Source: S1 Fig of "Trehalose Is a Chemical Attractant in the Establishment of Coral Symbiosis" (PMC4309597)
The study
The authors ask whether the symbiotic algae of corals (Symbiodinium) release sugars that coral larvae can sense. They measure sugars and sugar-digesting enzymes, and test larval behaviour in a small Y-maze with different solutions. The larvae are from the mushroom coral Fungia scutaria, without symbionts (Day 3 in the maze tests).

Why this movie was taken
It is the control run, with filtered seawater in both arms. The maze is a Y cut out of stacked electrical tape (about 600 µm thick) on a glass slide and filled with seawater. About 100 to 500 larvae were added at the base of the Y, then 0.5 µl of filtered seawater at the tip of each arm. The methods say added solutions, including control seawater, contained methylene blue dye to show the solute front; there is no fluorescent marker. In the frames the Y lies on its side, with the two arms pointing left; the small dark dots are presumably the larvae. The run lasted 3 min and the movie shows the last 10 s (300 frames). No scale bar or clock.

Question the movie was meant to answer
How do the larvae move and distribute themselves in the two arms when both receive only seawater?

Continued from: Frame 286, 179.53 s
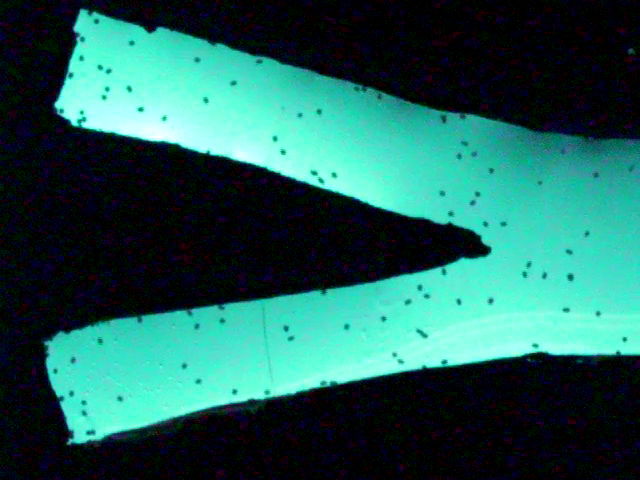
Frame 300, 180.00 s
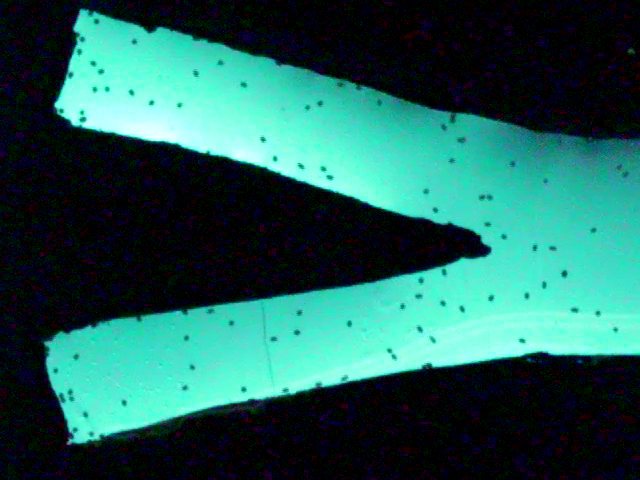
The larvae end the run still swimming on separate headings, with both arms occupied and neither clearly gaining. Along the lower arm's inner wall near the tip, one larva crosses from open water to the tape within about 0.25 s and then holds there end-on, partly merged with the dark edge. A short way forkward, one close neighbour stays at the wall, another slides tipward along it, and two move off, one of them forkward. Such mixed behaviour fits individual ciliary thrust with brief wall retention.

In the upper arm, two larvae near the inner wall overlap for about 0.1 s, then one carries on toward the wall without reaching it as the other moves tipward. Several larvae in the outer half still move forkward, but one slides tipward along the outer wall, so slow circulation, if present, does not override swimming. The junction group spreads apart. These 10 s supply a baseline of scatter, collisions and wall-holding without added sugar; they cannot show how the arms filled earlier.

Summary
Fungia scutaria planulae have no muscular paddles; beating cilia are known to drive them, although this movie cannot resolve the beat. Throughout 170 to 180 s, symbiont-free larvae occupy both arms and the junction. In open water outside the tips they typically swim at about five body lengths per second. They hold nearly straight courses over half a second and turn gradually over several seconds. Neighbours often take opposite directions along one arm (170.50, 178.16 s).

Meetings mostly end in tenths of a second: larvae slip past, stall or deflect (174.92 to 177.63 s), which favours chance collisions over lasting attraction. Walls stop some swimmers and guide others toward tips or fork (172.04, 175.95 s). Within a body length of tape the typical speed falls to under one body length per second. Visits followed from start to finish mostly last 0.4 to 1 s, but some larvae stay at an end wall for more than 5 s.

The visible larvae in the lower arm's distal quarter fall from about 23 to 15. Part of this is only apparent: at 175.42 to 175.95 s a file of larvae moves into the dark tape edge, where bodies cannot be followed. Exchange with the rest of the arm is nearly balanced.

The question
Answered for these 10 s. With only seawater added, larvae swim in many directions and use both arms about equally: 41 visible in the upper and 45 in the lower at 170.00 s, 41 and 40 at 180.00 s, averaging 38 and 40. In the companion run with 0.1 M trehalose in the upper arm, about 83 larvae sit in that arm and 33 in the other. Most of the 83 lie in its distal part, spread across open water and nearly motionless. In that part, 87% of open-water larvae away from the tape are slow or still, against 29% in the same place here. Loose groups at walls and corners therefore occur without sugar, but the broad, halted crowd in the trehalose arm does not.

This movie cannot show how the arms filled during the first 170 s. No dye front is evident, and one run of each kind cannot establish statistical equality or a sugar effect.

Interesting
First, the comparison suggests that larvae stop where the sugar is, so arrest after random swimming could build the crowd without steering toward it. Coral larvae can halt their cilia: Acropora planulae do so when light dims (PMC13245902). Confidence is good for the stillness, low for the cause. Tracking larvae as they enter a sugar front, with high-speed imaging of cilia, would separate arrest from directed turning; an equally concentrated inert solute would control for osmotic effects.

Second, larvae meet tape end-on and often hold there, partly hidden, before coming off. Wall-guided swimming could fill corners without chemotaxis. Rounded, transparent walls would show who stays.

Third, upper-arm larvae near the outer wall late in the run (178.60 to 180.00 s) hint at circulation, but over the whole arm the bias is no larger than its error and was opposite at the start. Chance headings suffice; passive beads would test for flow.

Fourth, one body near the upper tip is fixed throughout, and may be attached, dead or not a larva. Its early neighbour crept past it over about 6 s and swam off, so prolonged slowness is reversible in at least one animal.

